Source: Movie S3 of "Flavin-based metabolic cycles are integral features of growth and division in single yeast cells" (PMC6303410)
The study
The authors grow unsynchronized single budding yeast cells (Saccharomyces cerevisiae, CEN.PK background) in a microfluidic device and use time-lapse fluorescence microscopy to follow metabolic state alongside the cell division cycle, under different nutrients, drugs and mutations.

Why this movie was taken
It belongs to the rapamycin experiment. Cells carrying a Whi5-mCherry reporter (not evidently shown here) grow in 1X YNB medium with 1% glucose and 150 nM rapamycin, an inhibitor of TOR and known to affect the cell division cycle. Left panel: greyscale fluorescence of a single column of cells in one trap, apparently the endogenous flavin channel (oxidized flavins fluoresce, reduced forms hardly do). Right panel: flavin fluorescence (A.U.) against time, building up as the movie plays; circles appear to be measurements and the cyan line a smoothed trace. The methods say one cell at the bottom of each trap was tracked; the movie does not mark it. Images every 10 min, printed clock 0 to 1090 min, 60X objective. Scale bar 5 µm.

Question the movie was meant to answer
How do flavin fluorescence and growth or division of a single cell behave over time in rapamycin?

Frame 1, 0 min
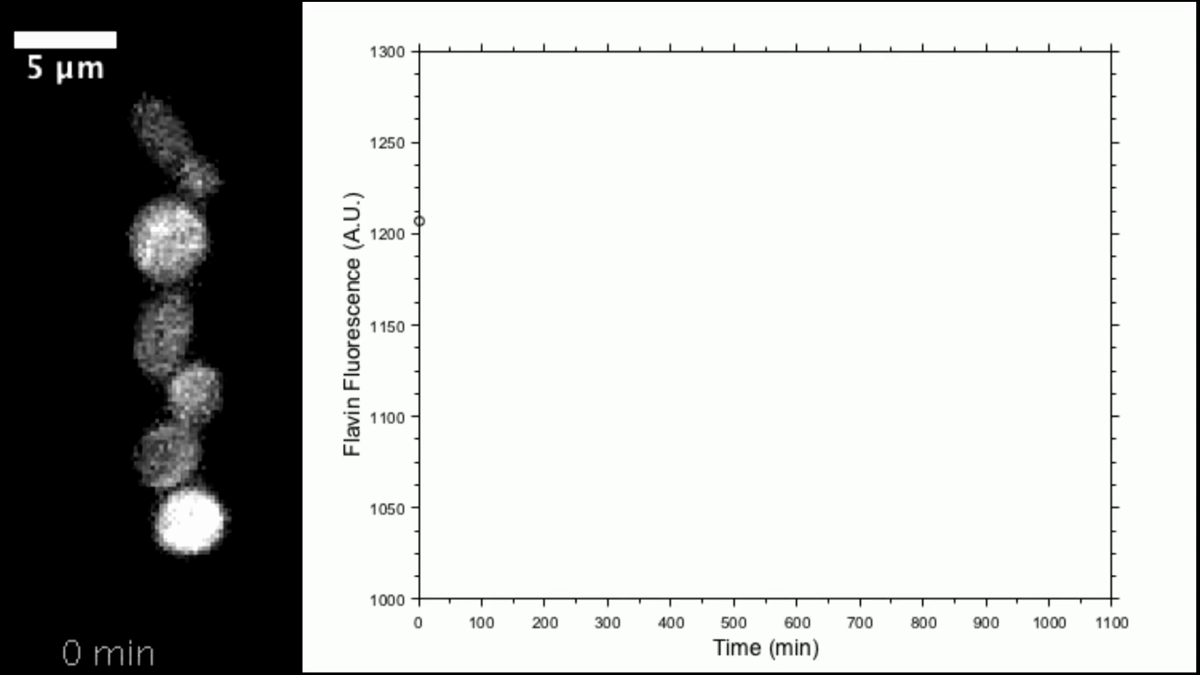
These budding yeast carry their own metabolic reporter: flavin cofactors (FAD, FMN) bound to enzymes, many of them mitochondrial, fluoresce when oxidized and go nearly dark when they accept electrons from fuel breakdown. The signal therefore follows the balance between electron supply and respiratory removal, although it also depends on how much flavoprotein a cell contains. Other work on yeast shows that this redox state can oscillate, often once per division cycle. TOR normally matches ribosome production, protein synthesis and growth to nutrients, and so helps cells reach the size needed to pass Start. With rapamycin inhibiting TOR while 1% glucose remains available, the experiment asks whether metabolic rhythm persists when growth and division are slowed or stopped.

At this first time point, about seven cell bodies share the trap and differ strongly in flavin signal. The bottom cell, probably the tracked one, is the brightest and displays near saturation; a larger round cell higher up is also bright, while the rest are dim. Such neighbours could differ in redox state, flavoprotein content or health; one image cannot separate these. The small body touching the elongated top cell may be its bud, but attachment is not resolved. The plot holds one value, near 1207 A.U., so no rhythm or drug response can be judged yet.

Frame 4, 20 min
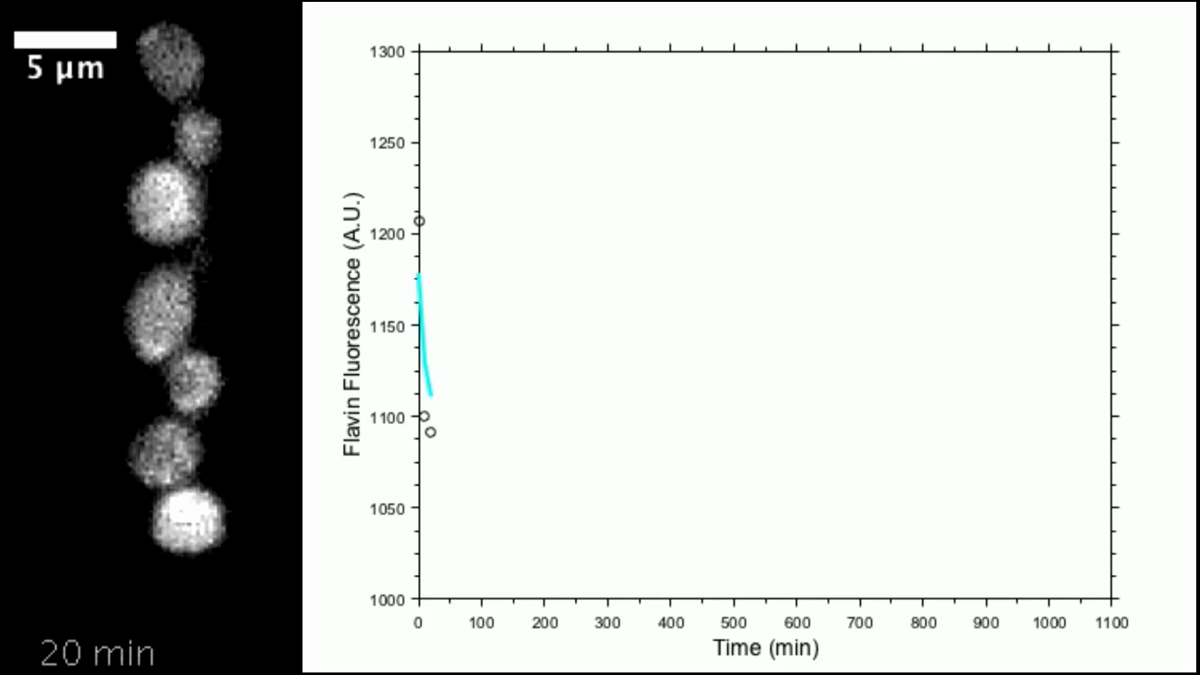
The bottom cell's flavin pool shifts toward the reduced, dark form, if this is the cell being plotted: its signal falls from about 1207 to 1100 A.U. in the first 10 min, then only to about 1092, and the cell itself dims without growing. Dilution by growth therefore explains little of the drop. More probably electron supply briefly outpaced respiratory removal, as cells adjusted to the device, medium or drug. Bleaching of flavins by the first exposure is also possible, although the oval cell mid-column brightens over the same interval, so the change is not shared by all cells. One fall cannot be called an oscillation.

Rapamycin has not visibly halted growth throughout the trap: the small body near the top enlarges, and by 20 min a very faint body appears at the tip of the oval cell, facing the large bright cell, probably a bud just emerging. The oval cell also looks bigger, but part of that comes from its brightening. The top cell has moved away from the small body, which weakens my earlier suggestion that it was that cell's bud; it could instead belong to the large bright cell below. No new bud is evident on the bottom cell.

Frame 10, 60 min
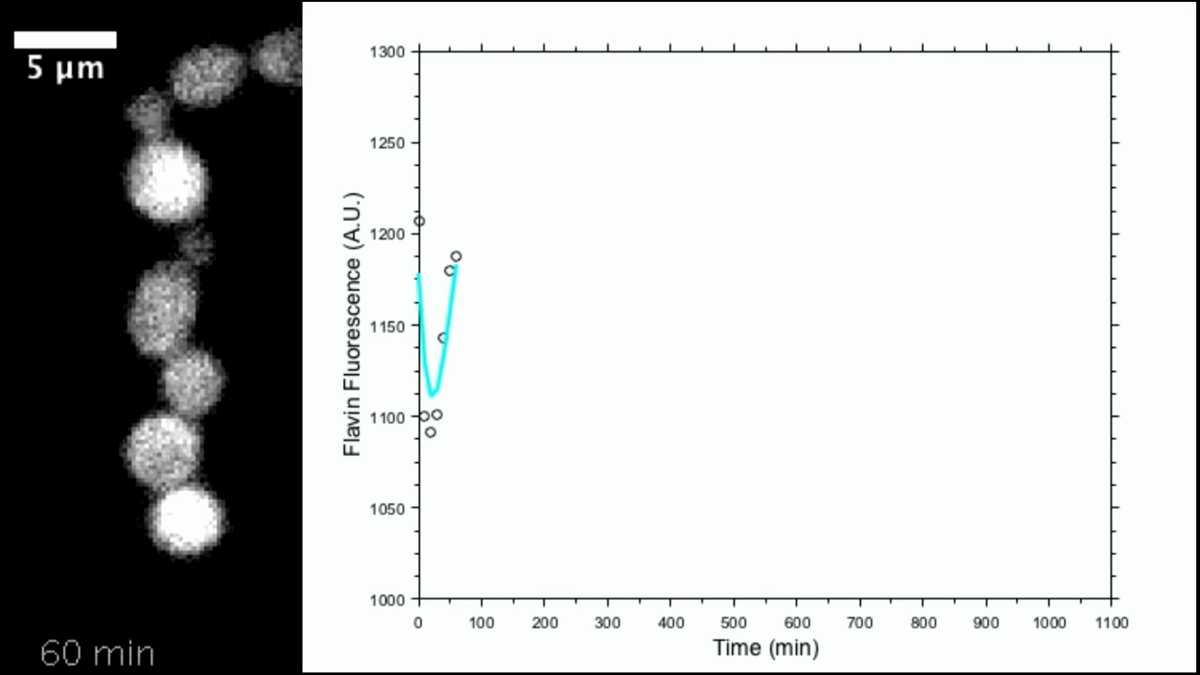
The tracked cell's flavin pool swings back toward the oxidized state, and it can now be placed: the bottom cell's own brightness dips and recovers with the plotted values, while the cell above follows them much less. The signal lingers near 1100 A.U. until 30 min, climbs fast through 1143 to 1180, then slows at about 1188, almost its starting value. Such recovery argues against irreversible bleaching as the main cause of the first fall. Respiratory removal of electrons has probably overtaken supply, although new flavoprotein could contribute. The bottom cell shows no bud and grows only slightly, so this swing has no visible division event beside it. One dip and recovery could still be adjustment rather than rhythm.

Other cells keep dividing in rapamycin. The large bright cell puts out a new bud beside where the small body sat, and the oval cell's faint bud enlarges. The small body, now larger, moves off, supporting the idea that it was the bright cell's previous daughter. These buds show that rapamycin has not blocked budding trap-wide, though cells already past Start may simply be finishing their cycle.

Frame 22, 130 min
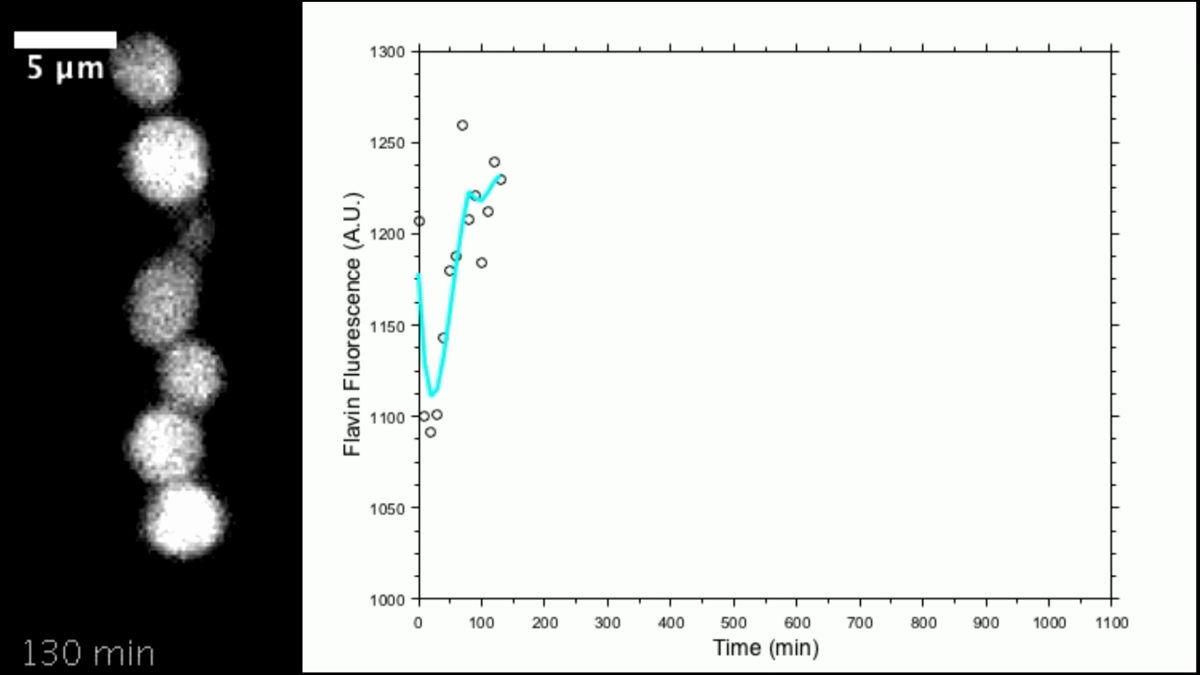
The tracked bottom cell's flavin pool stops its rapid climb and settles in a more oxidized or flavoprotein-richer state. Its signal spikes to about 1260 A.U. at 70 min, then scatters between 1184 and 1240. The smoothed trace flattens near 1220-1230, and its small dip around 100 min is within that scatter, so there is no second cycle yet. The bottom cell grows, widening from about 3.9 to 4.1 µm, but makes no bud. The cell just above it brightens too, so part of the rise may be a shared response. In other yeast work, TOR inhibition turns up genes for mitochondrial respiration [PMC11076046], which could contribute here.

Growth differs sharply between neighbours. The large bright cell's bud expands from about 2 to 3.5 µm and by 130 min may have separated, consistent with a cycle begun earlier running on in rapamycin. The oval cell's bud stays small and dim, so its growth is slow or stalled.

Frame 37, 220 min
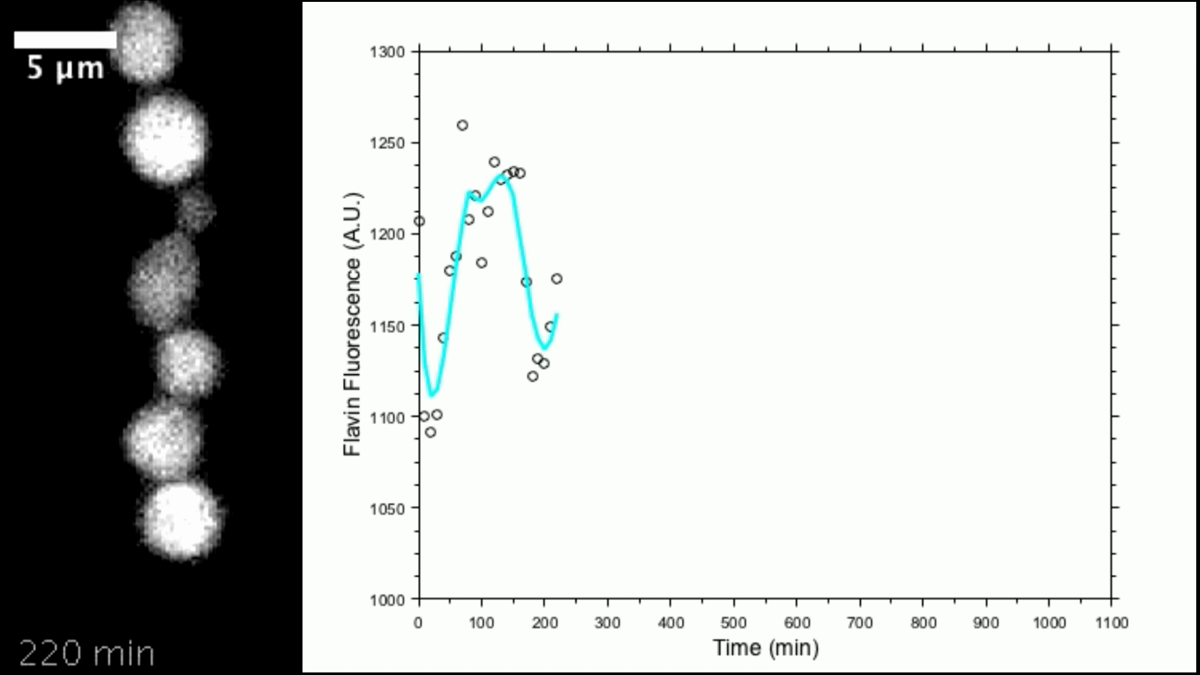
The tracked bottom cell's flavin pool leaves its high state and goes through a second reduction, so the plateau I called settled was temporary. Its signal holds near 1233 A.U. until 160 min, collapses to about 1122 by 180, stays low until 200, then recovers to 1175. The smoothed troughs, near 20 and 200 min, lie about 180 min apart. Such a fast fall and rebound fits a redox switch better than loss and resynthesis of flavoprotein: electron supply probably outran respiratory removal, then fell behind again. Some neighbours also look dimmer around 190 min, so a brief change in focus or illumination could contribute.

The bottom cell neither buds nor clearly enlarges, so the swing again occurs without visible division. Two troughs suggest a rhythm separable from budding, but do not prove periodicity. The bright cell's daughter keeps growing, to about 4 µm long, without budding, while the oval cell's faint bud enlarges only slightly; growth in rapamycin is slow but not abolished.

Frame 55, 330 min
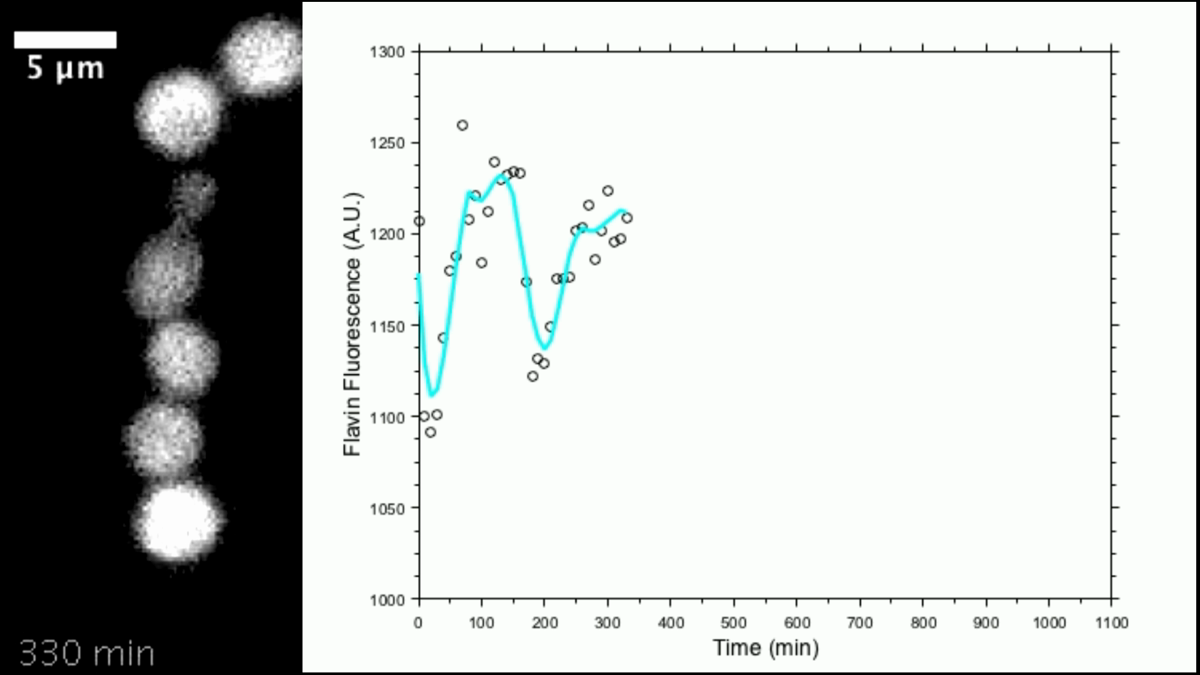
The tracked bottom cell's flavin pool completes its second recovery toward the oxidized state. Its signal pauses near 1175 A.U. until 240 min, reaches about 1202 at 250, then scatters between 1186 and 1224. This repeats the first swing's quick rise followed by a plateau, though slightly lower, probably because respiratory removal again balances electron supply. The cell just above dims as the bottom cell stays bright, so a shared illumination change explains this plateau poorly. A third fall is still needed to test the roughly 180 min interval.

The bottom cell keeps growing, from about 4.2 to 4.5 µm wide, and still makes no bud. No new bud appears on any visible cell, consistent with low TOR activity holding cells before Start, as known in other yeast work [PMC4579850]. The bright cell's daughter swings to its mother's side, rounder and larger, so some growth continues. The oval cell's bud grows only slowly beyond 2 µm, apparently joined by a thin neck, which suggests a stalled or very slow cycle.

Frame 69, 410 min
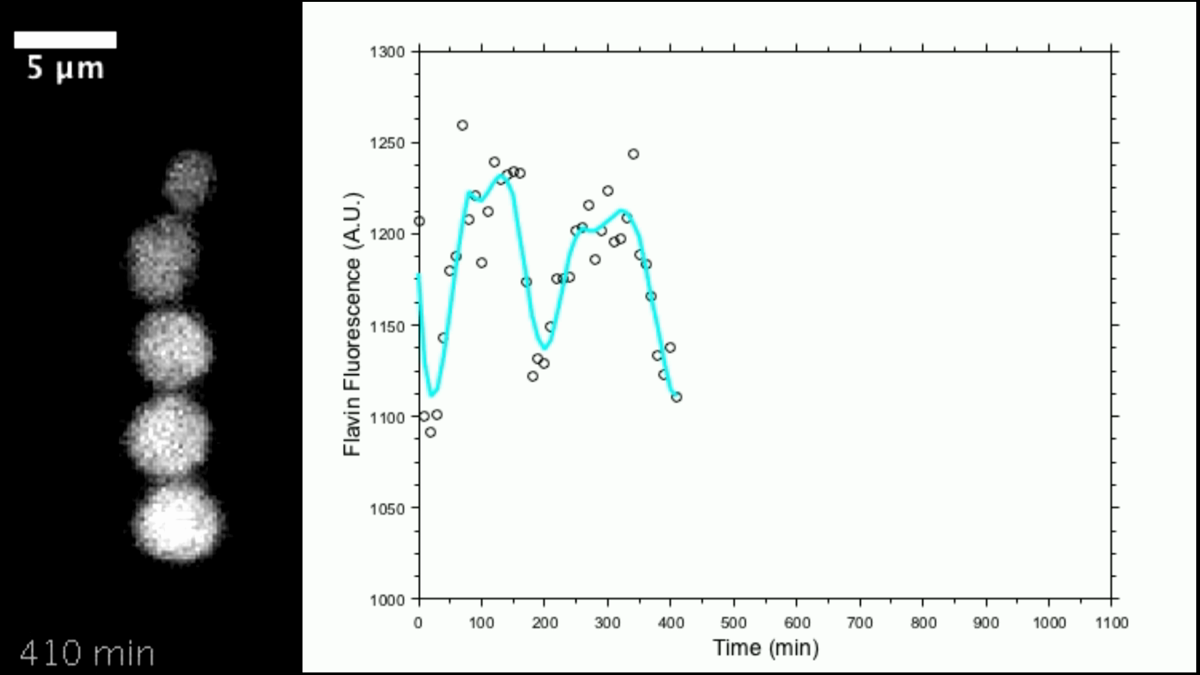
The tracked bottom cell's flavin pool swings toward the reduced state a third time. After a brief high of about 1244 A.U. at 340 min, its signal slides through 1166 at 370 to about 1110 by 410. The cell dims while the cell directly above it brightens and the next holds steady, so shared illumination or focus loss explains this fall poorly. Electron supply probably outpaces respiratory removal again. This third low comes about 200 min after the second, much like the earlier interval of about 180 min, which strengthens the case for a slow metabolic rhythm, although no rebound marks the trough yet.

The bottom cell stays unbudded and nearly constant in size, so the swing again needs no visible division. The oval cell's bud lengthens from about 2.5 to 3 µm, so I now read its cycle as slow rather than stalled. The large bright cell and its daughter leave the trap between 400 and 410 min, which ends their record rather than showing death.

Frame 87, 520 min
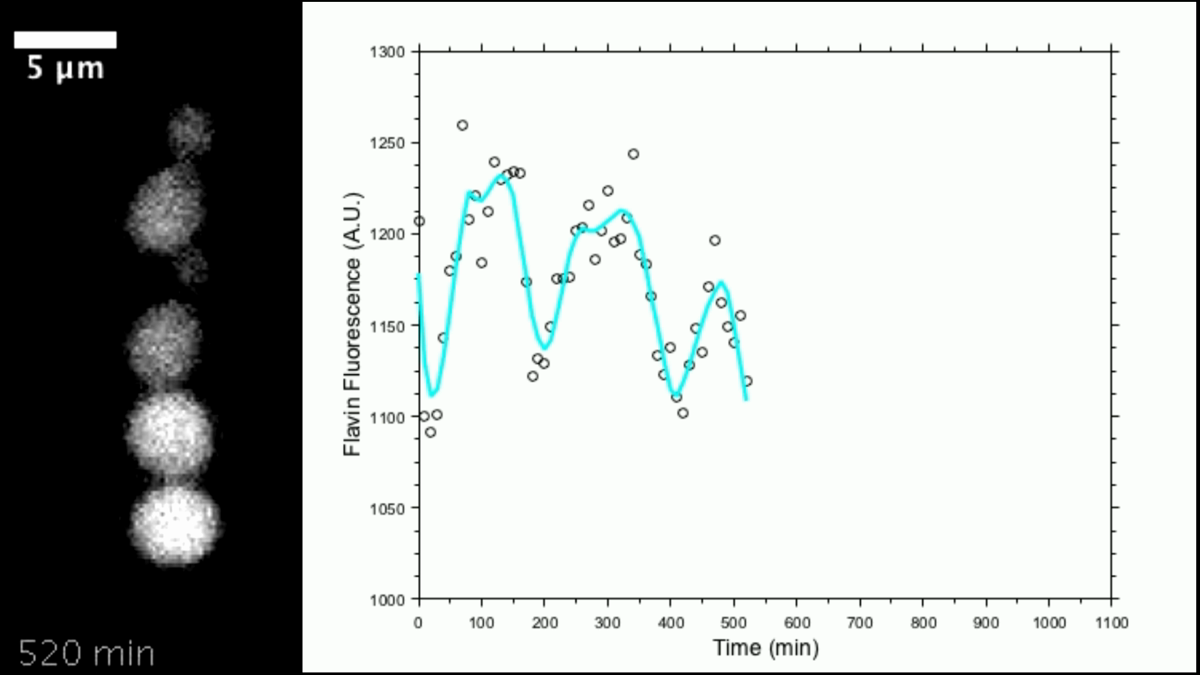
The tracked bottom cell's flavin pool completes its third dip, then reoxidizes only briefly before swinging back toward the reduced state. Its signal bottoms near 1102 A.U. at 420 min, climbs to 1196 at 470, then falls unevenly to 1119 by 520. The rebound supports a repeating rhythm, but this high is lower and lacks the earlier plateau. The period therefore looks variable: respiratory removal of electrons probably overtook supply for a shorter time. The bottom cell remains unbudded at nearly constant size.

The oval cell probably starts a new bud: a faint body emerges beside it around 470-490 min, reaches nearly 2 µm and moves with it, while the older bud becomes more clearly set apart. If so, the cell has passed Start well into rapamycin treatment, so my suggestion of a general hold before Start was too broad. That fits other work in which common laboratory strains arrest only late in rapamycin [PMC4579850]. The drug's effect on division differs between neighbours.

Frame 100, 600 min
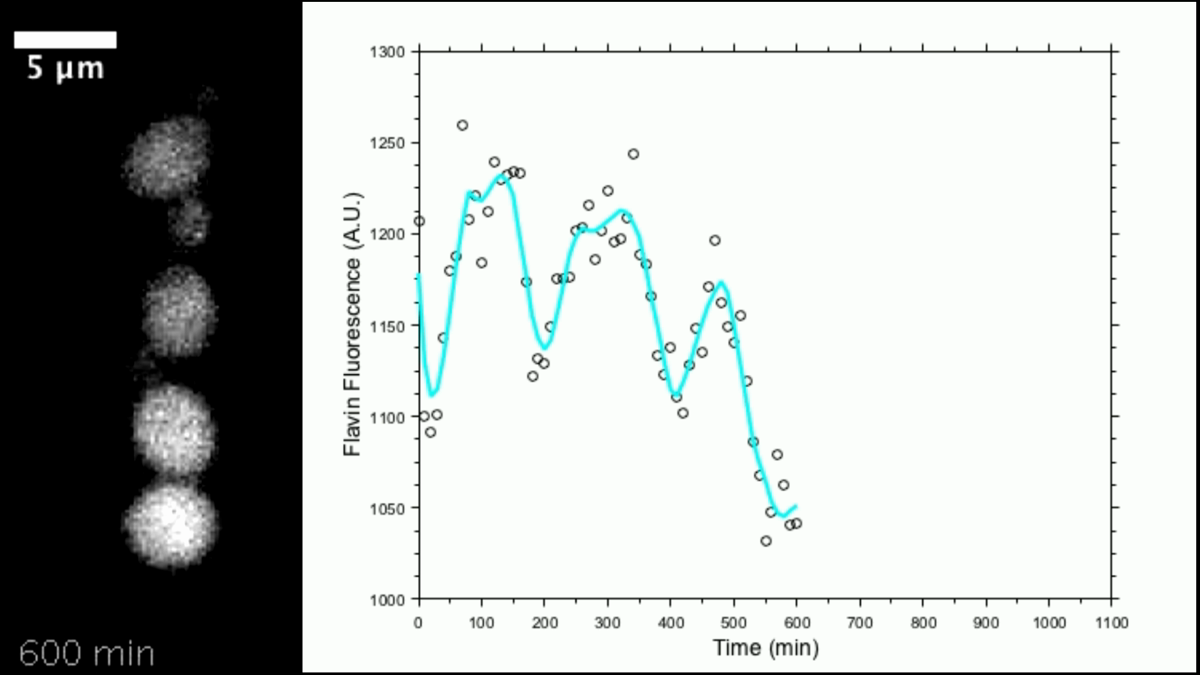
The tracked bottom cell's flavin pool makes its deepest swing toward the dark, reduced state. Its signal drops from 1119 to about 1032 A.U. by 550 min, rebounds briefly to 1079, then sits near 1040. The smoothed low, near 580 min, follows the last by about 170 min, fitting the rhythm, but no lasting recovery marks the trough yet. Because the last two highs also fell, a slow decline in flavoprotein content or bleaching may underlie the redox swings. The bottom cell visibly dims, whereas the cell directly above hardly changes until the end of the interval and the third cell dims only a little, so a shared focus or illumination change can explain at most part of the fall. The bottom cell stays unbudded at nearly constant size.

The oval cell's newer bud enlarges to slightly over 2 µm, supporting its late passage through Start in rapamycin, while the older bud fades and nearly disappears, probably leaving focus or the trap. A very faint body appears between the second and third cells from the bottom; it may be another new bud, but its parent is unclear.

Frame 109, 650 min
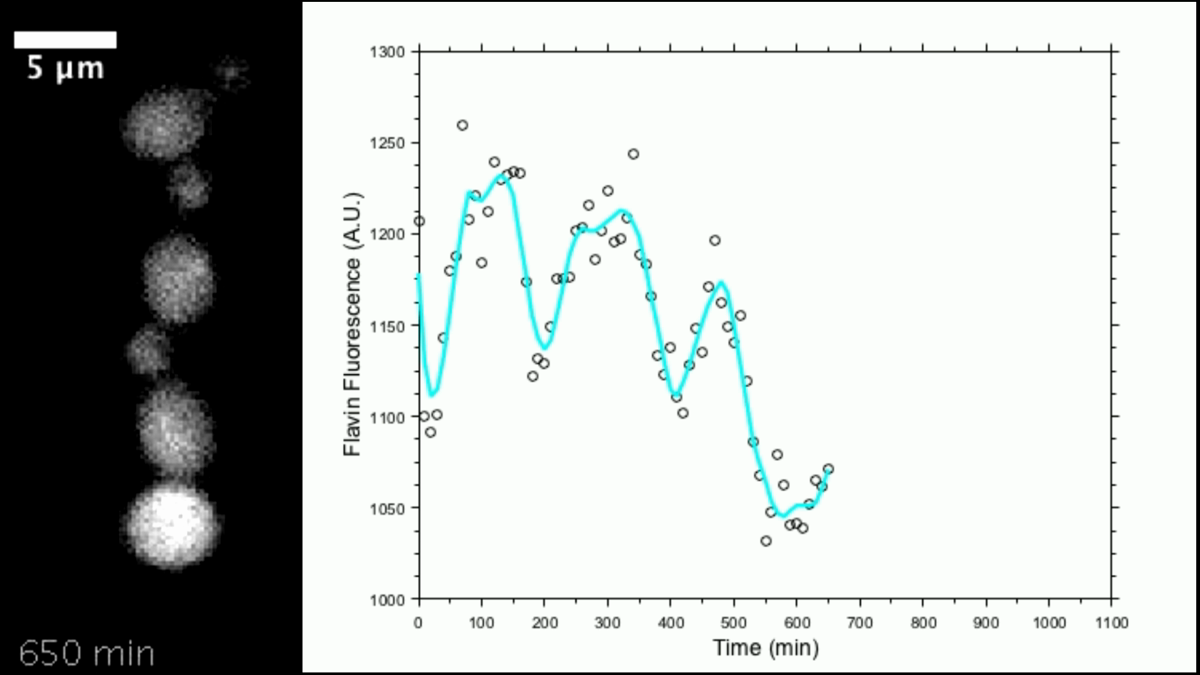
The tracked bottom cell's flavin pool begins to turn back toward the oxidized state. Its signal stays near 1040 A.U. until 610 min, then creeps up to about 1071 by 650. Respiratory removal of electrons is probably starting to overtake supply again, but this recovery is much slower than the earlier ones and only a little larger than the scatter. The cell above dims abruptly between 600 and 620 min as the bottom cell slightly brightens, so a shared focus or illumination change explains the rise poorly. The bottom cell remains unbudded.

Another cell probably buds late in rapamycin: the faint body noted earlier grows to about 2 µm against the third cell from the bottom, its likeliest parent, though attachment is unresolved. The oval cell's newer bud hardly enlarges. A faint body reappears just beyond the oval cell, perhaps its older bud, which would then have left focus rather than the trap.

